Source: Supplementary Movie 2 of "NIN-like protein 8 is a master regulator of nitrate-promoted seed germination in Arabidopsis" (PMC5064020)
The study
Nitrate stimulates seed germination in many plants. The authors study NIN-like protein 8 (NLP8), a transcription factor of Arabidopsis thaliana, using mutants, gene expression, DNA-binding tests and imaging, and ask how nitrate acts on it.

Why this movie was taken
It is part of the comparison of NLP8 with its relative NLP7, which is filmed in the same way in a companion movie. The plants carry NLP8 fused to GFP (35S::NLP8-GFP, constitutive promoter); green reports where the fusion protein is. The grey background is probably transmitted light, but this is not stated. Plants were grown for 7 days in long days on 2.5 mM ammonium succinate as nitrogen source, then 3 mM nitrate was added under a Zeiss LSM 710 confocal microscope. One picture every 3 s after nitrate addition; 100 frames, so about 5 min if none were dropped. Single panel, no printed clock or scale bar; scale and the plant part filmed are not stated.

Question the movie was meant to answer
Where in the cells is NLP8-GFP, and does its location change or stay the same in the minutes after nitrate is added?

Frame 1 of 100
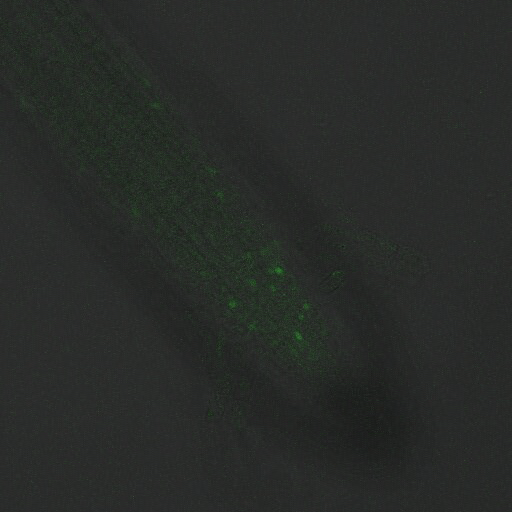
Nitrate is both a nutrient and a signal to the plant, and NLP8 is one of the transcription factors that turn it into gene expression. NLP proteins bind nitrate-responsive promoters through their RWP-RK domain, so they can act only when inside the nucleus. In earlier work on the relative NLP7, nitrate-starved cells kept the protein largely in the cytoplasm, and nitrate made it accumulate in nuclei within minutes by blocking its export. The experiment asks whether NLP8 is controlled by the same traffic, or is nuclear already and regulated in another way.

The organ is probably a root near its tip, judging by its tapering cylindrical form, with what may be shed root cap cells beside it. Its cells were raised on ammonium without nitrate. At the start of recording, NLP8-GFP is already concentrated in about ten compact, separate bodies, mostly toward the tapering end, which are most likely nuclei, though no DNA marker confirms this. A faint haze fills the rest of the organ; it could be cytoplasmic protein, out-of-focus signal or autofluorescence. Because nitrate has just been added, this pattern probably reflects the nitrate-free state, but there is no earlier frame to prove it. If NLP8 behaves like NLP7, more nuclei should light up over the next minutes.

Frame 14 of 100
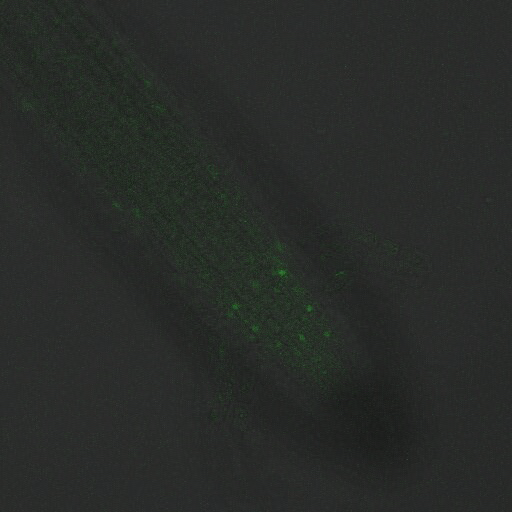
About 40 s into nitrate exposure, NLP8-GFP is still held in the same kind of compact, probably nuclear bodies, with no general wave of nuclear accumulation. The brightest nucleus, and the ones on either flank near the tapering end, can be followed throughout at roughly constant brightness and keep their spacing while the whole root shifts slightly.

Individual nuclei do change, but in opposite directions. One closer to the tip gradually becomes visible and another on the near flank sharpens, while a formerly bright neighbour and some fainter ones in the middle dim. Nitrate-blocked export should instead raise the signal in many cells together and drain the cytoplasm, and the diffuse haze shows no clear loss. A small tilt or focus drift of the root, carrying some nuclei into the optical plane and others out, is the likelier cause. NLP7 took minutes to respond in earlier work, so a slower shift of NLP8 is not yet excluded.

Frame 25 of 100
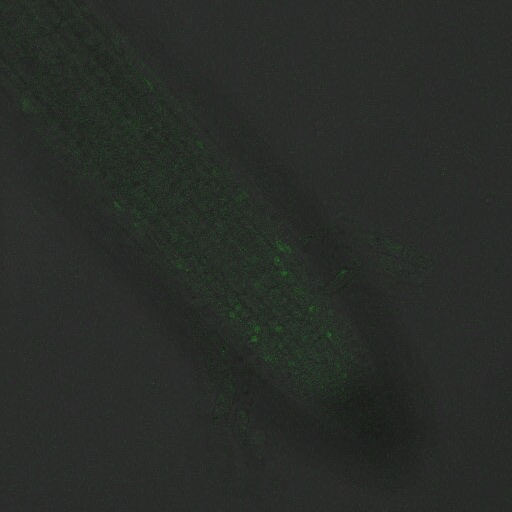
NLP8-GFP remains in separate, probably nuclear bodies just over a minute after nitrate was added. There is still no coordinated nuclear gain and no clear loss of the diffuse signal, so nothing yet looks like the nuclear retention reported for NLP7.

The main change is a turnover of the nuclei in view. The brightest nucleus and one on either flank, all steady until now, lose roughly half their signal, and one nearer the middle almost disappears. Over the same 30 s a neighbour just shootward of the brightest emerges with another at the margin beside it, and on the opposite flank a second nucleus strengthens severalfold next to one that holds.

A shared export of NLP8 could dim the first group, but it would not fill the second. The visible section of the root also widens by about a tenth, and by more near the tip, while the loose cells alongside sharpen. The optical plane has therefore probably moved deeper, toward the root's widest section, leaving some outer cells and entering others. The newly emerged nuclei look compact and filled, so nothing at this resolution yet shows how NLP8 is arranged inside them.

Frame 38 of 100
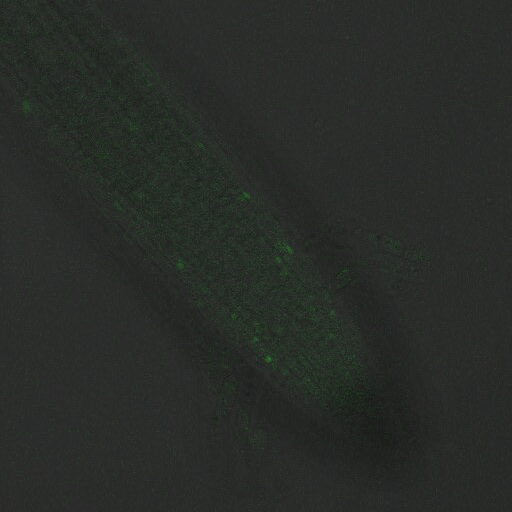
NLP8-GFP stays in separate, probably nuclear bodies nearly two minutes after nitrate was added, and the cells still show no shared rise in nuclear signal or clearing of the diffuse haze. Nuclei lying further inside the root outline near the tip fade, while others become clear at its edges: one on the near flank tipward of the fading pair roughly triples in brightness and is still strengthening, one further shootward on that flank sharpens, and two or three appear or strengthen on the opposite margin.

This inward loss with outward gain, as the visible section of the root keeps widening, is what an optical plane moving deeper into a cylinder would produce, if the visible nuclei belong to outer layers such as epidermis or lateral root cap. Bleaching alone would not brighten some nuclei, and nitrate-driven retention should not empty their neighbours. The root's core shows few distinct nuclei, perhaps because light is lost with depth or 35S is weak there. With different nuclei sampled over time, a modest NLP8 response could still be missed.

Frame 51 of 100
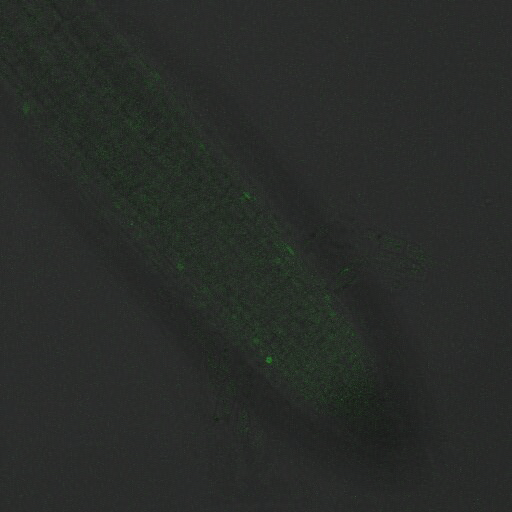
NLP8-GFP keeps its place in the cells two and a half minutes after nitrate was added: it stays in the same probable nuclei, and the cells neither gain nuclear signal together nor lose the diffuse haze. This stretch is a better test than earlier ones because the plane of focus has drifted less, so several nuclei can be followed throughout. The brightest, on the near flank toward the tip, gains about another third in the first 20 s and then levels off. One further shootward on the opposite flank rises only slightly, and the others on the near flank hold roughly steady.

Blocked export, as reported for NLP7, could strengthen a nucleus in this way, but it should strengthen its neighbours too. In the cluster on the opposite flank, the inner nuclei dim while the outermost persists as a narrow streak along the margin, and faint nuclei inside the near flank weaken. The brightest nucleus is therefore more likely finishing its entry into the optical plane as others leave it. The likelier reading is that NLP8 was already nuclear, leaving nitrate to control its activity there, which this movie cannot show.

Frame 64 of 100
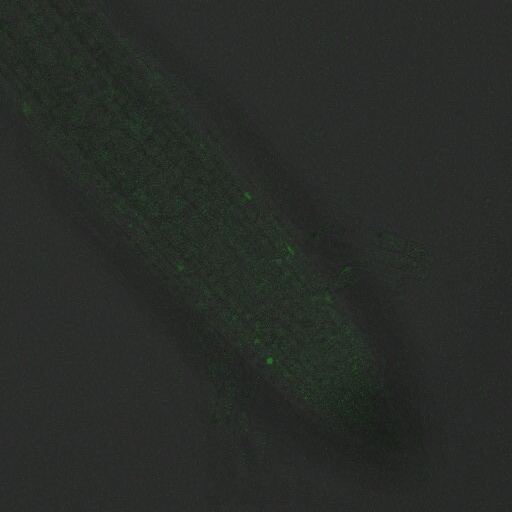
NLP8-GFP keeps the same distribution just over three minutes after nitrate was added, with no net movement between cytoplasm and nucleus that the movie can resolve. The root now lies almost still and its visible section barely widens, so the same half-dozen probable nuclei can be followed throughout. The brightest, on the near flank toward the tip, its fainter neighbour, one further shootward, and those along the opposite margin all hold their places at about the same brightness. No new group of nuclei lights up, and the diffuse haze does not drain.

This is the clearest evidence so far against an NLP7-like response, since retention in earlier work appeared within minutes (PMC9310391). The steady nuclei also make bleaching a weaker explanation for the earlier dimming, leaving focus drift as the main one. Steady brightness does not mean NLP8 is immobile: import and export could continue in balance.

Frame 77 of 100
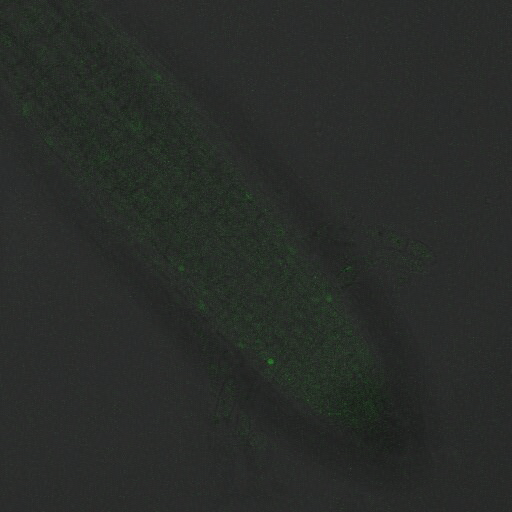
NLP8-GFP still sits in scattered, probably nuclear bodies nearly four minutes after nitrate was added, and the cells show neither a shared nuclear gain nor a clearing of the diffuse haze. The brightest nucleus, on the near flank toward the tip, stays compact and strong throughout, and the one further shootward on that flank also persists, a little fainter. Any nitrate-driven import or export large enough to see should have altered these two together.

Other nuclei change gradually and in opposite directions. On the opposite flank, a pair of streak-like nuclei and one shootward of them fade, while one closer to the tip becomes rounder and clearer. On the near flank, the faint neighbour of the brightest nucleus is lost as another emerges further shootward. The diffuse signal also extends further toward the root apex, where little was visible before. Focus drift has probably resumed, bringing more of the apex into the plane, since NLP8 leaving nuclei would not lengthen the lit part of the root. Uniform bleaching would not brighten some nuclei. A small NLP8 response in the cells leaving the plane remains untestable.

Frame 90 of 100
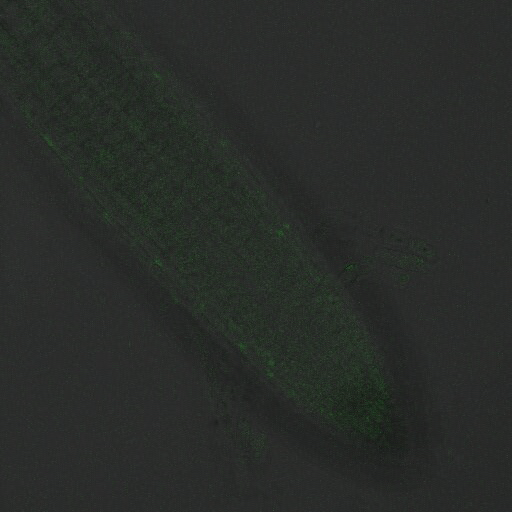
Nearly four and a half minutes after nitrate was added, the cells still show no collective movement of NLP8-GFP into or out of nuclei, although different probable nuclei now carry the visible signal. The brightest one, long the most useful reference, declines steadily to less than a third of its strength, most of it over about 30 s. A fainter nucleus appears just tipward of it, and the rounded one across the root near the tip fades too. Meanwhile a pair further shootward on that opposite flank sharpens, and an elongated one strengthens well shootward on the near margin.

Nuclear export could empty a nucleus, but it would not explain others appearing at the same time, and the area around the brightest one rises only slightly, continuing an earlier trend. At the root apex the diffuse signal becomes clearly stronger as the outline extends to the tip, and the visible section widens by about a seventh just shootward. The optical plane has probably moved deeper again and now cuts the small, dense cells of the apex. Their signal could be cytoplasmic NLP8 or autofluorescence. The elongated marginal nuclei probably belong to outer cells seen edge-on. With its steadiest reference lost, this interval tests slow NLP8 redistribution less well than the earlier still period.

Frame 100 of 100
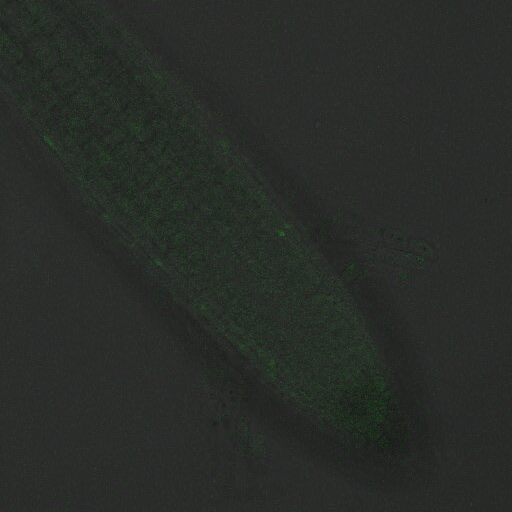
NLP8-GFP ends the recording, about five minutes after nitrate was added, still in a few separate, probably nuclear bodies, and no group of cells has gained nuclear signal together or cleared its diffuse haze. On the opposite flank, the inner nucleus of the shootward pair stays compact and is slightly sharper at the end, while its fainter partner holds. The elongated nucleus well shootward on the near margin also persists. Those nearer the tip on that margin weaken a little, perhaps from slight remaining drift or bleaching. The root's outline now hardly changes, so these 30 s are a second fairly still stretch, though with fainter nuclei to follow.

Across the movie, NLP8 shows no sign of the nuclear retention known for NLP7. In the companion movie, NLP7-GFP begins as diffuse signal filling cells and is gathered into rows of nuclei by this time. The simplest reading is that NLP8 was already nuclear without nitrate, so nitrate probably acts on the resident protein, for example by changing its activity or partners. That step is invisible here. With no pre-nitrate frame, no DNA marker and fewer clear nuclei than at the start, a small or slower redistribution cannot be excluded.

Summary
NLP8 is a transcription factor through which nitrate changes gene expression, and it can do this only from the nucleus. In earlier work, its relative NLP7 moved into nuclei within minutes of nitrate supply (PMC9310391), and in the companion movie, filmed the same way, NLP7-GFP begins as diffuse signal filling cells, first gathers in a few nuclei at about 2 min and fills rows of them by 4–5 min. Here, cells of what is probably a root tip, raised on ammonium, already hold NLP8-GFP in about ten compact, probably nuclear bodies when recording starts (frame 1). Between about 40 and 75 s (frames 14–25) most of the starting nuclei lose about half their signal or more while others appear, largely toward the root margins; the visible section of the root widens at the same time, so the optical plane has probably moved deeper. From about 2.5 to just over 3 min (frames 51–64), the root is nearly still and several nuclei hold their brightness. The brightest one persists to nearly 4 min (frame 77), then fades as nuclei elsewhere sharpen and the apex comes into view. At 5 min (frame 100) a few bodies remain. At no stage do the cells gain nuclear signal together or visibly lose their diffuse haze. Nitrate therefore probably acts on NLP8 already in the nucleus, a step this movie cannot show.

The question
The movie answers partly. NLP8-GFP lies in discrete bodies that are probably nuclei, above a faint haze of uncertain origin, and its location shows no nitrate-driven change over about 5 min. Frame 1 shows the bodies present at the start; frames 51–64 are the best test, because the same nuclei stay in view and neither fill nor empty; the brightest also persists to frame 77. Frames 90–100 are fairly still too, but brief and with fainter nuclei. Frames 14–38 and 64–90 are weaker evidence, because drift swaps the nuclei in view; over the whole movie the visible section widens by more than half. The NLP7 companion shows that a large redistribution would be visible at this frame rate, although its root drifts as well. Fewer bright nuclei are visible here at the end, so modest loss from some cannot be strictly excluded. There is no pre-nitrate frame, DNA marker or mock treatment, and a response before frame 1 would be missed.

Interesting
First, the NLP8-GFP bodies look filled, whereas several NLP7-GFP nuclei in the companion movie look like rings with a darker centre late in the recording, as expected for a protein kept out of the nucleolus. NLP8 may be spread differently inside the nucleus, but weak signal, focus and coarse sampling could hide a ring, so my confidence in a difference is low. Both proteins imaged at higher magnification with a DNA stain and a nucleolar marker would decide.

Second, few cells show bright nuclei although the promoter is nominally constitutive. Optical depth probably explains much of this, but patchy 35S activity, silencing or cell-specific NLP8 turnover could contribute. My confidence in a biological difference is low. Z-stacks beside a 35S-driven nuclear GFP control, with and without a proteasome inhibitor, would separate these.

Third, the diffuse signal at the root apex rises from about frame 70 and levels off near frame 95, ending nearly twice as strong as in the root further shootward, without distinct bright nuclei. It could be NLP8 in the cytoplasm of small, dense tip cells, but because it follows the outline reaching the apex, a newly sampled plane or autofluorescence is likelier, so my confidence in redistribution is low. Drift-corrected z-stacks with untransformed roots and mock-treated controls would test it.

